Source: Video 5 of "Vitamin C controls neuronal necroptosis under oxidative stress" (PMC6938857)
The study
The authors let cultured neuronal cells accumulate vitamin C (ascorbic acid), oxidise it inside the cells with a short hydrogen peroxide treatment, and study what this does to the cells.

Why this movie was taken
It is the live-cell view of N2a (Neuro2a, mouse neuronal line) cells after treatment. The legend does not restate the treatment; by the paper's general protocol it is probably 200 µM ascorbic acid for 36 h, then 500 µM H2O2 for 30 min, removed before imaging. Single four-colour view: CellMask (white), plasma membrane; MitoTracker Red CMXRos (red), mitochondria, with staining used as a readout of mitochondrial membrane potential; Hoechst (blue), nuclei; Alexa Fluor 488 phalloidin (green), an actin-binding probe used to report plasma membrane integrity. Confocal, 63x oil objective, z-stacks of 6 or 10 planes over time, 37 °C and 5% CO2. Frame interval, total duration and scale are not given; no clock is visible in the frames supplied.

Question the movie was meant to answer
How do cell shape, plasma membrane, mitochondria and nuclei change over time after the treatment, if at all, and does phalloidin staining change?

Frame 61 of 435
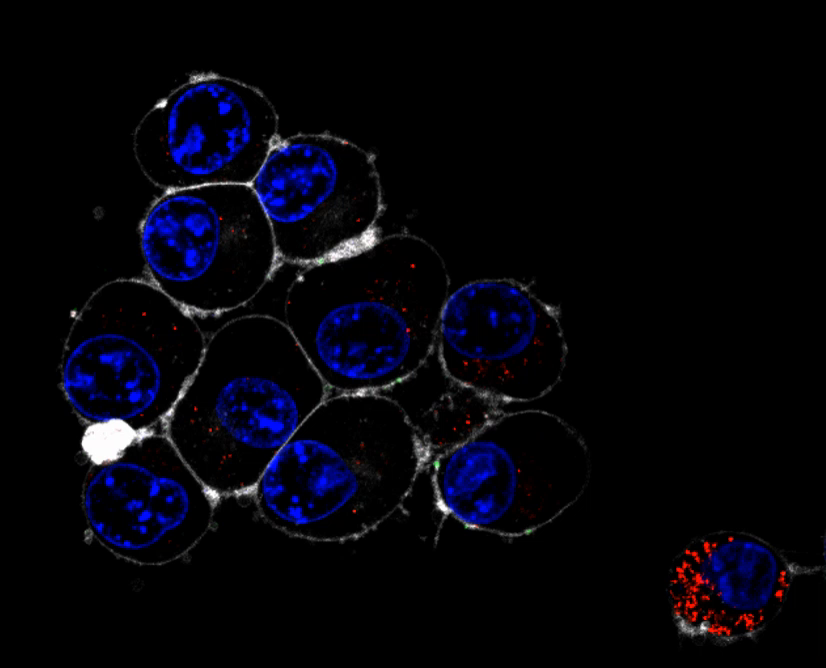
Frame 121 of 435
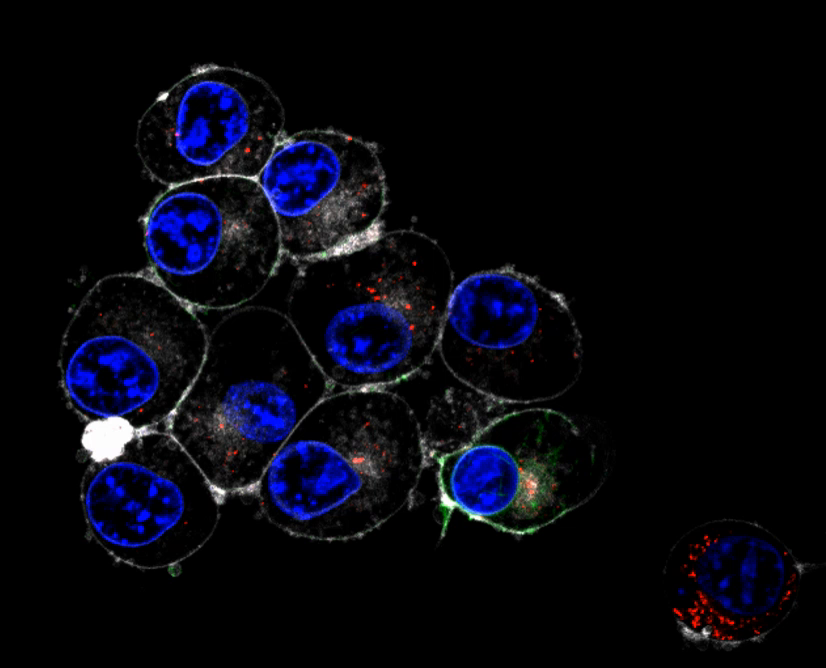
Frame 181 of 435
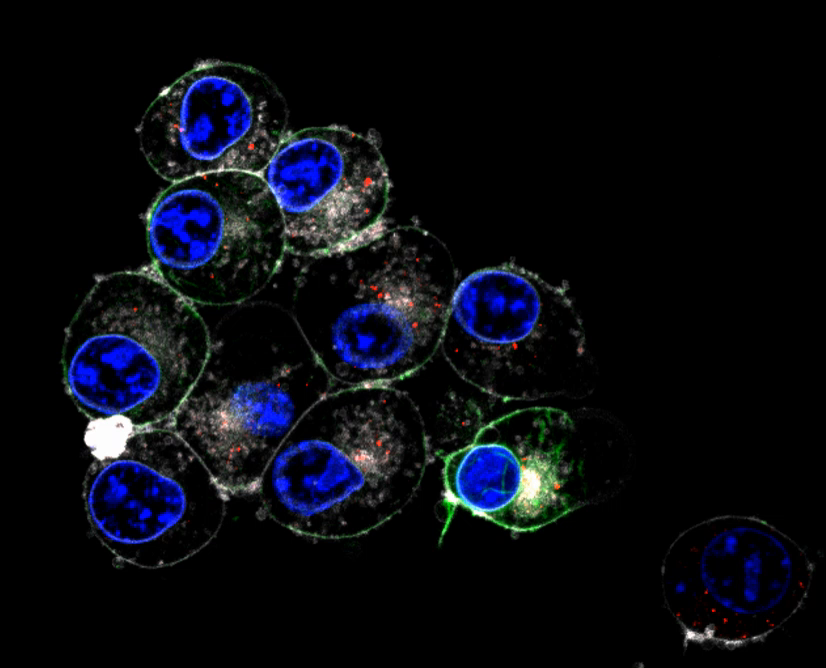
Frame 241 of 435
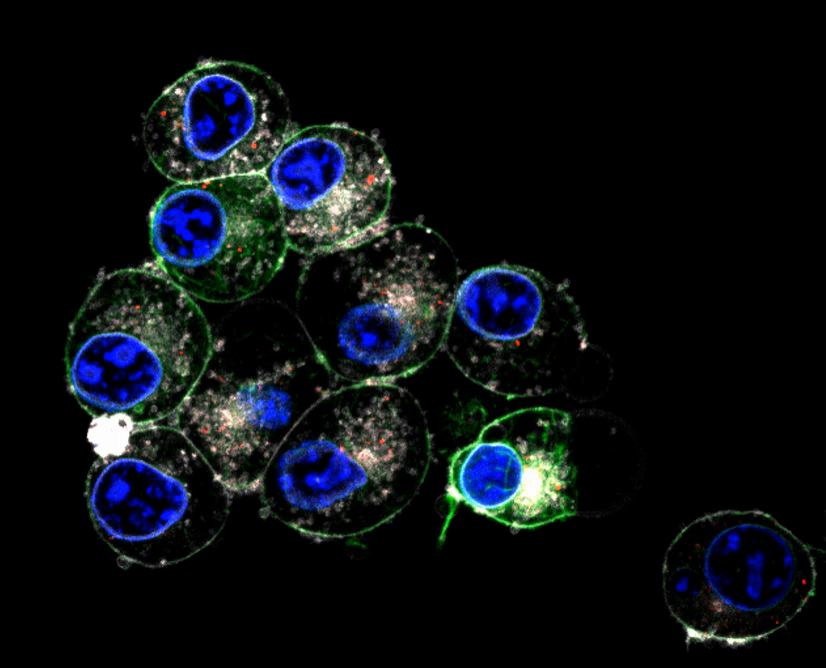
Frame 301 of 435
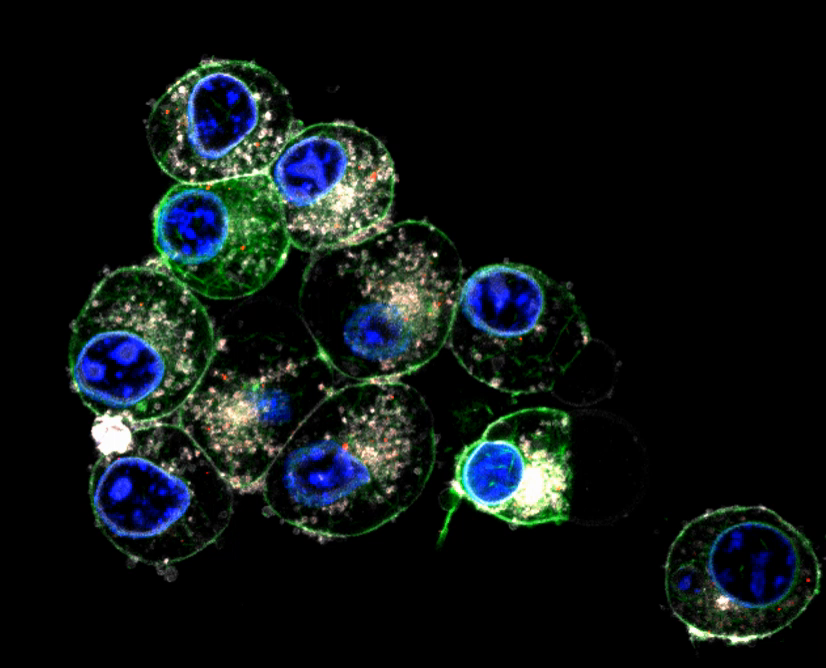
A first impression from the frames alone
A large actin-free bleb keeps ballooning after the cell already admits phalloidin, while its cortex retracts to a straight edge. Seen: the lower-right cell labels with phalloidin by about frames 109-121. Its thin CellMask-rimmed bleb then keeps enlarging to about frame 241, while the actin boundary at its base flattens into a sharp line. The bleb holds no organelles, CellMask grains or phalloidin. The right-hand cell makes a smaller dome while its interior is still weakly labelled. Established: labelled phalloidin is only about 1.3 kDa, and a leaky cell can still swell if larger molecules are retained. Inference: the lesion passes small molecules but holds macromolecules, so colloid-osmotic pressure lifts membrane off the cortex. The retracting cortex could also push fluid into the bleb. Permeabilisation and mechanical rupture would then be separate steps. A sealed-off bleb with its own barrier is an alternative.

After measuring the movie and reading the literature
Membrane bubble keeps growing on already leaky cells
In several dying neuron-like cells, a bubble of bare membrane went on growing for a time after the cell had begun to admit a small dye, and in the clearest cell the remaining actin shell pulled back into a straight wall at the bubble's base.

What drives the bubble cannot be tested here: there are no z-stacks, no size-graded probes, no osmoprotectants and no blebbistatin, and I opened no untreated control. What can be seen is timing.

In 4 of 5 blebbing cells that I followed, a bubble of bare membrane grew after phalloidin entry had begun. Two were measured over many time points, one for a single step, and one was judged by eye. The fifth, a cortical neuron, made most of its bubble before dye was detectable. In the main movie only 2 of about 12 cells make a large bubble in this plane, and others label without one.

The main movie is really 29 time points. In the lower-right cell phalloidin rises from background at frames 83-98 and levels off by about frame 263. An actin-free rim appears at about the same moment. The bubble's section then nearly doubles, from 4,645 px at frame 173 to 8,566 px at frame 368. The ragged actin edge straightens, its spread over six rows falling from about 50 px to 4 px. The neighbour makes a smaller dome while weakly labelled.

Nuclear sections shrink or vanish across the field, so focus matters. The best check is one cell in the long N2a movie, seen whole in transmitted light. Its bubble starts before dye is detectable, has a radius of 62 px at first clear phalloidin entry, and reaches about 84 px while both dyes climb. In HN33 the bubble grows for one step after entry and then stops while dye keeps rising. Bubbles began before detectable dye in 3 of 5 cells, so 'first leak, then balloon' is not a rule.

That the bubble holds no phalloidin is uncertain, because the display is clipped. One of three lumens measured, in HN33, shows even green bounded by the rim; the other two read near zero.

Colloid-osmotic inflation is reasonable but untested. In the one cell measured, the body loses about as much section as the bubble gains, so fluid pushed from the body is a live rival. Fading optical contrast hints at dilution but is not monotonic.

The source paper reports bubbles permeable to phalloidin before loss of membrane integrity and pictures them in Fig. 5. I read the supplement's legends but not its images, and the other main figures were not viewed. The nearest opened paper scored rounded extrusions that enlarge after dye influx in pyroptotic macrophages. What remains new is small: a neuron-like example with a straight actin wall.

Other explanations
1. Hydraulic transfer (body shrinkage or cortex contraction pushes fluid into the bleb). For: in 1 of 1 cell measured the body section falls about 4,500 px while the bleb gains about 3,900, total roughly flat. Against: single plane, nuclei shrink across the field; blebbistatin/ROCK-insensitive necroptotic blebbing in macrophages argues against myosin drive specifically. About 40%, alone or combined with osmosis.

2. Sealed-off bleb. For: lumen phalloidin reads 0 or near 0 in the main bleb and 0.000 in the mmc10 bleb up to f380, though both displays are processed or clipped. Against: in 1 HN33 bleb the lumen carries even green (2.2 rising to about 6.7) bounded by the rim, bath 0. So 1 of 3 lumens measured shows entry. About 15%.

3. Focus or section change only. For: changing nuclear sections. Against: DIC growth in 1 mmc10 cell; a base that stays put while the dome extends. Under 10% as the full account.

4. Phalloidin stabilises the cortex and makes the straight wall. Not testable here: no unlabelled actin reporter. About 15%.

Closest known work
NEAREST OPENED: PMC5682879 (pyroptosis in macrophages). Swelling was scored as 'rounded membrane extrusions that enlarged from BMMs following dye influx', and permeability is separable from lysis. Same: bleb growth after small-dye entry. Left as new: only a neuron-like-cell example with an actin label, showing a straight actin wall at the bleb base.

PMC6294780 (opened): necroptotic macrophages form balloon-like protrusions concomitant with Sytox Green entry, insensitive to blebbistatin and Y27632. Same: necroptotic ballooning. Differs: no F-actin boundary, timing concomitant.

PMC12779560 (opened; only the abstract passage came back): cells with SIGLEC12 knocked down or out are defective in necroptotic rupture and show ballooning.

PMC8293990 (abstract only): osmotic pressure and cytoskeleton depolymerisation in pyroptotic astrocyte blebbing.

PMC3513597 (abstract only): oncosis review, Na+ influx, volume increase, blebbing, rupture.

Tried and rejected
- Circle fits failed in the main movie before f173 and at f383 and in mmc10 after f380, where they locked onto another feature; not used.
- Lumen phalloidin in the main movie is uninformative because bath and lumen are clipped to 0. The mmc10 lumen reads 0.000 to f380, against lumen retention.
- Late mmc10 lumen-versus-outside green was dropped because those circles were bad.
- HN33: the bleb bottom stops moving (row 84 at f355, 93 at f365, then 93-92) while phalloidin rises from 6.6 to 21.7. Growth after entry lasts one step there and does not follow dye uptake.
- Body-plus-bleb balance not taken as volume conservation, because nuclear sections change.
- Raw green includes white CellMask; green minus red was used.
- Searches for 'Blebbing confers resistance against cell lysis' and bubbling death found nothing closer.

